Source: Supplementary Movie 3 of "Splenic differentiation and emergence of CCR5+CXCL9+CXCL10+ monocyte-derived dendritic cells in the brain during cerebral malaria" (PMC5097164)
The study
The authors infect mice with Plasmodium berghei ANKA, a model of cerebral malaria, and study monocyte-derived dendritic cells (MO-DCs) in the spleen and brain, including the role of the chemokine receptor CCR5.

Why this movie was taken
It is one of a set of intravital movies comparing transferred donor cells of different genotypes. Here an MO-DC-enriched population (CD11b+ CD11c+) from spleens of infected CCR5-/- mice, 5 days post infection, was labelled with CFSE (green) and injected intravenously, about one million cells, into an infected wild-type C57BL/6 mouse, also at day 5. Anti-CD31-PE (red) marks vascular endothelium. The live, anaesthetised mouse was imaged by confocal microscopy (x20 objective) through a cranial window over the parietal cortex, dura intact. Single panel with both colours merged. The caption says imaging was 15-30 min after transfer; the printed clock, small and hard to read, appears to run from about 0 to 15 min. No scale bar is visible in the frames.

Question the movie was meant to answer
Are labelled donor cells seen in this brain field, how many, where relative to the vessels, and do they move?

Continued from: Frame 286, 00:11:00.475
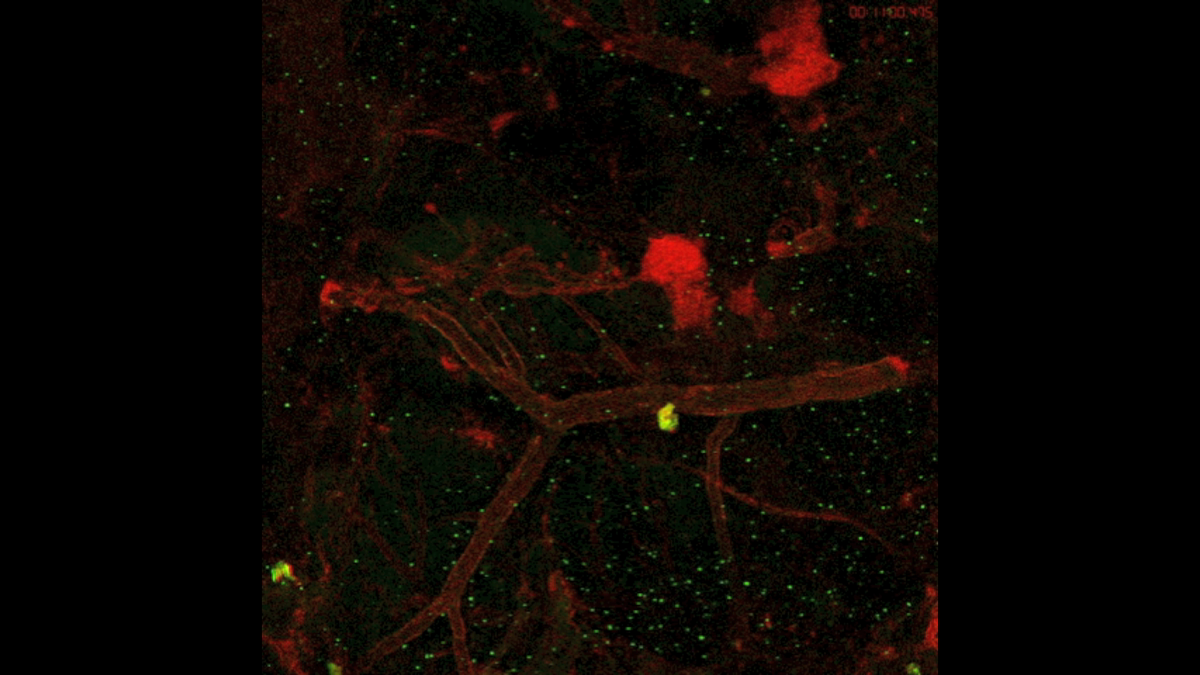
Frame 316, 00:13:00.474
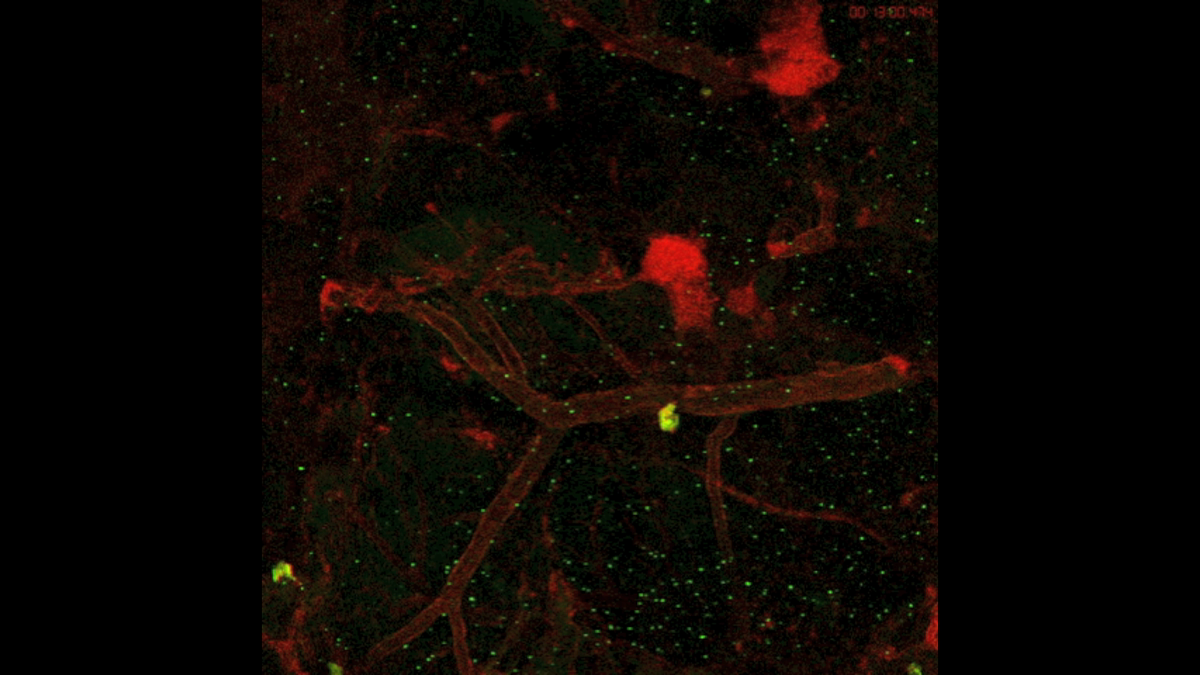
The candidate cells remain anchored through thirteen minutes, and the endothelium captures no new whole cell. The body beside the trunk keeps its place, and its notch and outline have varied by no more than a few per cent since the start, so it shows neither contraction nor probing. The isolated body and the dual-signal spot by the upper vessel also stay put.

This now counts against slow migration as well as patrolling: in other tissues, motile dendritic cells often cover a few micrometres per minute, enough to exceed a cell diameter by now unless they keep turning back. A sessile perivascular macrophage, a firmly arrested cell or an intact dead cell all still fit.

More than four in five specks hold their places across these two minutes. In tissue they are almost all fixed, and the exchange is greatest over the left-hand branch, which supports my guess that a few small particles move in its lumen. The endothelial ring at that branch's far end keeps its form, so the vessel is not remodelling.

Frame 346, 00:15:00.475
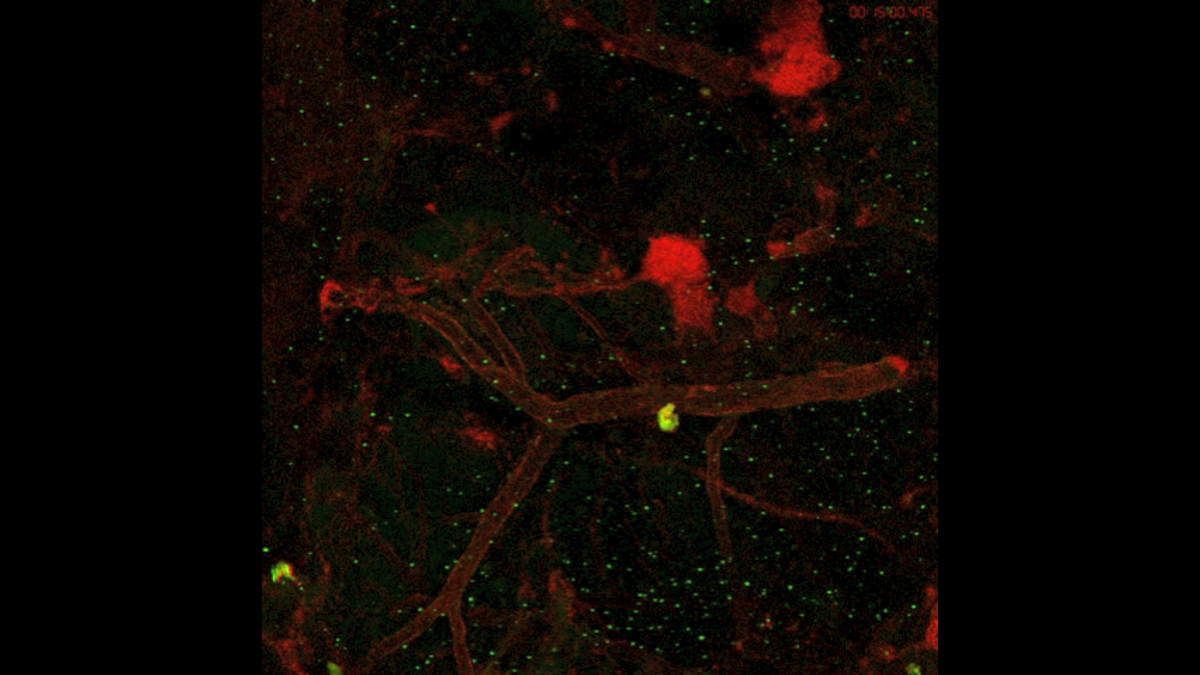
The candidate cells stay anchored to the end, and the endothelium captures no new whole cell. From start to finish the field holds at most four: one touching or overlapping the trunk wall, one away from any clear vessel, and two cut by the edge. Allowing for slight drift of the whole field, the body by the trunk has moved less than a twentieth of its length in 15 minutes. No cell gains or loses a lasting place, so any capture happened before recording began. An early wave in the first 15 minutes after transfer would have been missed, as would cells that tethered briefly between the one-minute images.

The body beside the trunk keeps its notched form, its upper lobe relatively richer in PE signal than its lower part. Uniform autofluorescence would not readily give this, so antibody bound to or taken up by a CFSE-labelled cell is possible, but a resident macrophage with mixed granules fits too.

The vessel network also keeps its layout, with no sign of rupture. The few faint, brief bodies seen in fine vessels contrast with the long CFSE-positive streaks that fill vessels in the two CCR5-sufficient movies. That fits fewer labelled cells passing here, but field, depth and blood flow also differ, so it does not by itself show a CCR5 effect on arrest.

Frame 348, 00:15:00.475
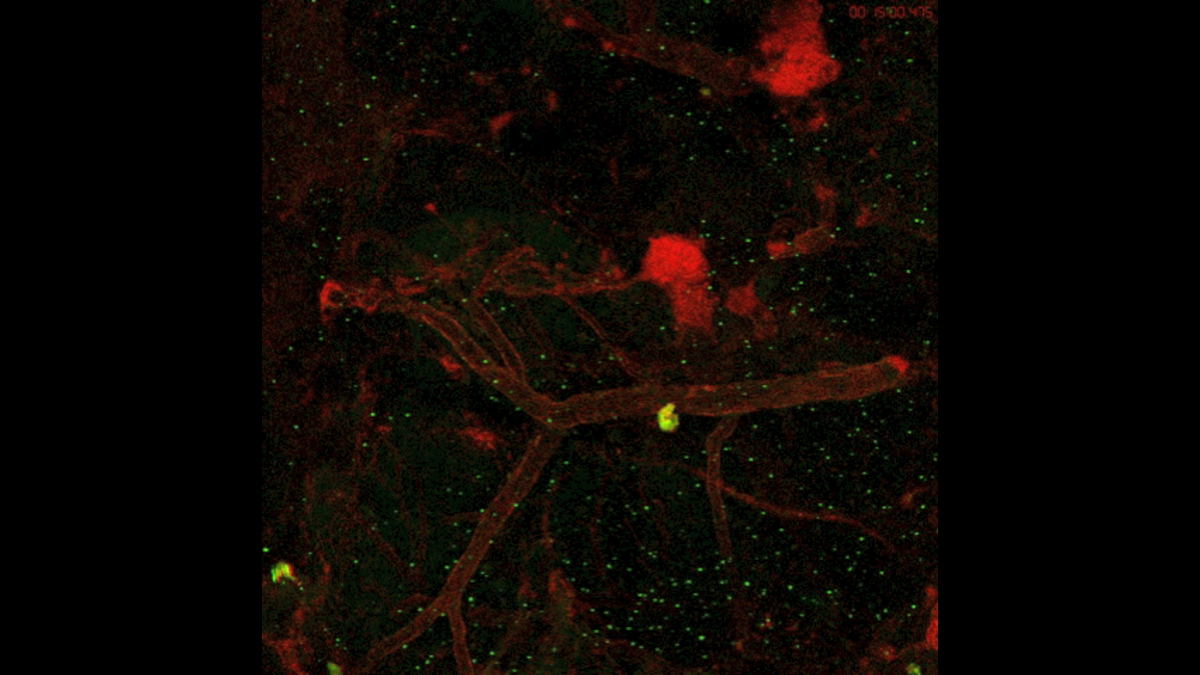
No biological time passes here: the clock still reads 00:15:00.475, and even the specks, which never fully matched between earlier time points, now coincide. This is the final image held, so the candidate cells' unchanged positions add nothing to the evidence for arrest, and the unchanged CD31-labelled endothelium says nothing new about vessel stability.

The record therefore ends at fifteen minutes with at most four stationary candidates, only one of them at the trunk wall, and none confirmed as a CCR5-/- MO-DC. It consists of sixteen images a minute apart. Donor cells that tethered briefly and detached, or passed in the blood, could have gone unseen.

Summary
Anti-CD31 outlines the endothelium of vessels at the cortical surface, probably meningeal and pial. In work elsewhere, P. berghei ANKA infection activates such endothelium so that it captures monocytes and T cells; CCR5, missing from these donor cells, senses chemokines that can promote arrest. At 00:00 the field already holds at most four cell-sized candidates: one touching or overlapping the trunk wall near a side branch, one away from any clear vessel, and two cut by the field edge. All remain in place in all sixteen one-minute images to 15:00. The trunk-side body moves less than a twentieth of its length, and its notch and lobes do not change. No new cell gains a lasting place. A few faint, small CFSE-channel bodies appear for one image in line with fine vessels (05:00, 06:00, 07:00), as passing particles would. Side branches and a small PE-rich body fade in one step at 03:00 and partly return by 07:00, best explained by a depth change, and the network keeps its layout. The candidates behave like firmly arrested cells, sessile macrophages or intact dead cells, rather than patrolling cells.

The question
Partly answered. At most four candidate donor cells are present, only one at a clear vessel wall, and none travels between 00:00 and 15:00. Number and lack of net movement are fairly clear. Donor identity is not, because the candidates also give PE-channel signal and could be autofluorescent resident cells; the isolated one has a thin beaded process, and in this infection stellate cells beside vessels are mostly resident macrophages [PMC4102563]. One plane cannot place the trunk-side body inside or outside the lumen, and brief tethering could fall between images. The paper's two CCR5-sufficient movies, filmed at the same rate, show long CFSE-positive streaks in vessels in nearly every image, about 50 in each; this field shows none that long, and two other distinct CCR5-/- movies show only five and three. This fits fewer CCR5-/- cells passing or lingering in these vessels. Cell dose, blood flow, focal depth and vessel type could also contribute, and streaks report transit, not firm capture.

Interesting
First, the trunk-side body carries both signals unevenly, its upper lobe being relatively richer in PE in every image. It could be a donor cell binding or ingesting anti-CD31, or a resident macrophage with mixed granules. Confidence is high in the overlap, low in identity. Spectral imaging, a no-transfer control and congenic-marked donors would test this.

Second, intense PE-rich masses persist beside vessels from 00:00 to 15:00, and the lower part of one widens by well over half between 00:00 and 02:00 and then holds. They could be leaked antibody, perivascular phagocytes that took it up, or platelet aggregates, since platelets carry CD31; the widening could be leakage or a depth change. Confidence is high in persistence, low in cause. An isotype-PE control, plasma dextran, and anti-CD41 and anti-CD206 staining would separate these.

Third, most CFSE-channel specks are fixed: about four in five keep their place from one minute to the next, against about 3% by chance, and more in tissue than over the left-hand branch, where some probably move in the lumen. The number detected rises by about a third, from roughly 340 at 00:00 to 450 by 07:00, then levels off. Confidence is high in fixity, low in the cause of the rise, because a depth change occurs in the same period and the earliest images are smoother. Fast z-stacks with unlabelled-donor and no-transfer controls would test whether any are donor-cell fragments.

